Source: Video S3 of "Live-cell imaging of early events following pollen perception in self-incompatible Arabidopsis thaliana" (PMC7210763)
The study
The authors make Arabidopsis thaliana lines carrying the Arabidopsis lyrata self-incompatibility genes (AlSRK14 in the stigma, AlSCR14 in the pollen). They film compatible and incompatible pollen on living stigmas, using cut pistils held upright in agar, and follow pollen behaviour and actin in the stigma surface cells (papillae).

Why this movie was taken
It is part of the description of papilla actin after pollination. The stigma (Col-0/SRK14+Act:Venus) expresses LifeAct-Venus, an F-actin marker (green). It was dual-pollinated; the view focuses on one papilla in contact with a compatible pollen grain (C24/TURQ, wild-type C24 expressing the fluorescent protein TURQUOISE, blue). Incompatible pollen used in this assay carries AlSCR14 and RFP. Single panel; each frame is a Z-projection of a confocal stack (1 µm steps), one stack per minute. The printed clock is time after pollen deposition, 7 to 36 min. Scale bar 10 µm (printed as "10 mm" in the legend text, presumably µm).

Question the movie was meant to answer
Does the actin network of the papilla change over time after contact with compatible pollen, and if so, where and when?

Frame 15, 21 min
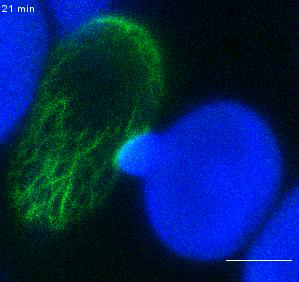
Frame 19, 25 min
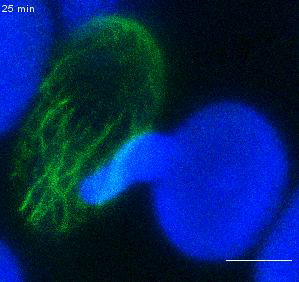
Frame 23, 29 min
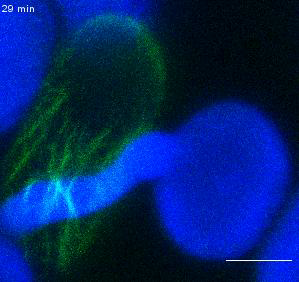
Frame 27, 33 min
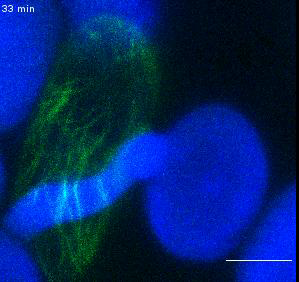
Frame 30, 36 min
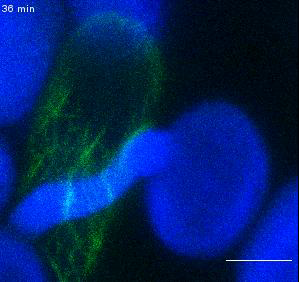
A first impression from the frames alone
A bright bar across the tube near its tip stays fixed while the tip grows past it. At 26 min a narrow bright bar crosses the tube just behind its tip and looks like a collar on the tip. At 27-28 min a bar stays at nearly the same place relative to the papilla while the tip moves on and more bars appear ahead of it. It therefore behaves as a papilla cable highlighted on tip arrival, not as a structure carried by the tube. The gain appears within one minute and stops close to the tube's edges, which could reflect a very fast local actin response or local tightening and flattening of the cortex.

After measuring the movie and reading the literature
Bright stigma actin bars stay as tube passes
In one stigma surface cell, bright actin bars crossing a growing pollen tube stayed with the stigma cell while the tube tip moved on, but only one or two of the four bars clearly brightened when the tube arrived, and the brightening did not repeat in the best comparison movie.

The cause of the bright bars cannot be tested here: there is no membrane or cytosolic marker, no depth and only one stack a minute. Two checks also came out against a general brightening response.

What holds is position. The stigma cell carries the green actin marker and the pollen tube is blue. The tube tip moved about 4.6 and 4.0 um in the two steps from 25 to 27 min and then reached the frame edge. The main bar stayed at x = 59, 62, 64 px, and in the step from 27 to 28 min 4 of 4 bars moved only 1-6 px, opposite to the tip. The bars are therefore not a collar carried by the tube. They are probably papilla cables. They later slide by about 2 um, so they are not fixed for good.

The brightening is narrower than first claimed. The main bar rose from an excess of about 35-46 to 124-145 in one minute. A second bar rose modestly, but a cable at that position had been as prominent four minutes earlier. The left bar did not rise beyond colour leakage, and the fourth has no certain counterpart. Contrast is 2-2.5 fold higher inside the tube outline than outside; the same outline placed on tube-free frames gave 1.1-1.8 in the six minutes before arrival, and 2.2-2.8 in two earlier frames. Peak brightness under the tube is no higher than in some frames before any tube. Total signal in the patch is 79, against 66 just before and 75 three to four minutes before.

It does not clearly repeat. In file s1, also compatible, faint bars lie across the tube, but cable contrast in the tube's path fell from 48-87 before arrival to 34-40 after. File s4 shows faint, brief bars that I did not track. Other movies are unsuitable or too coarse.

The likeliest reading is that papilla cables are bunched, tilted or flattened where the tube dents the cell wall inward, a deformation already measured, together with ordinary cable turnover. Local actin assembly remains possible; the source authors propose a pressure response, and needle touch draws actin within 2-5 min in cotyledon cells.

The paper reports focalization along the tube in 20 of 24 papillae. Its Fig. 4C appears to show this papilla but stops at 19 min; Figs 7, S2, S5 and S7 show no such bars. What is left as new is a small detail from one cell.

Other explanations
1) Rapid local polymerization or bundling (about 20%). For: main bar, 35-46 to 124-145 in 1 min; needle touch draws actin in 2-5 min; source authors propose a pressure response. Against: left bar does not gain, no gain in file s1, brightness within the earlier range.
2) Normal cable turnover and movement (part of the 75%). For: a cable of prominence 107 stood at x 48 in frame 17 and had faded by 19; in/out ratios of 2.2-2.8 occur in frames 12-13 without a tube. Against: coincidence with tip arrival in the main bar.
3) Tip-carried collar (about 3%). Against: displacement of tip and bars; LifeAct is under the stigma SLR1 promoter.
4) TURQUOISE leakage (about 5% as main cause of the gain). For: explains most of the +25 of the left bar; clipped blue. Against: about 100 grey-level rise of the main bar, smooth blue.
5) Focus or papilla shift (part of the 75%). For: lower flank enters view (below-patch 23 to 58, frames 20-22). Against: head signal does not rise.
6) Newly assembled cables at the tube (counted in rival 1): not excluded at 1-min sampling.

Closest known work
Nearest: PMC7210763 (opened, source): papilla actin focalization along the compatible tube path. Left as new: in one papilla, separate bars that stay in place after the tip has passed.
PMC7462616 (opened, passages): tubes grow between papilla wall layers, causing bump and invagination (LTI6B-GFP); no actin imaging.
PMC12148235 (opened, passages): model of the same indentation; no papilla actin in passages read.
PMC2435237 (opened, passages): needle touch gives an actin patch in 2-5 min, cables focus later, and a thick cable stays in place 51 min; other cell, marker and stimulus.
PMC13081707 (opened, passages; commentary): FERONIA/ADF3 and actin at the pollen contact; not tube crossing.
Iwano 2007 (Brassica): known only through citations in checks.
Searches in checks found nothing on bars across a tube.

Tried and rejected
Rejected claim from my first draft: that the 2-2.5 fold inside/outside contrast shows a gain locked to the tube. The tube-free null gave 1.1-1.8 in frames 14-19 and 2.2-2.8 in frames 12-13. Rejected: 'cables gain about 3-fold' as a general statement; only the main bar does. Rejected: weak repeat of the gain in file s1; pre-arrival excess is higher than after. Rejected: tip-carried collar. Leakage as the main cause: too small and smooth. Patch totals as actin mass: ambiguous. Head registration unstable in later frames, so no drift-corrected long track.

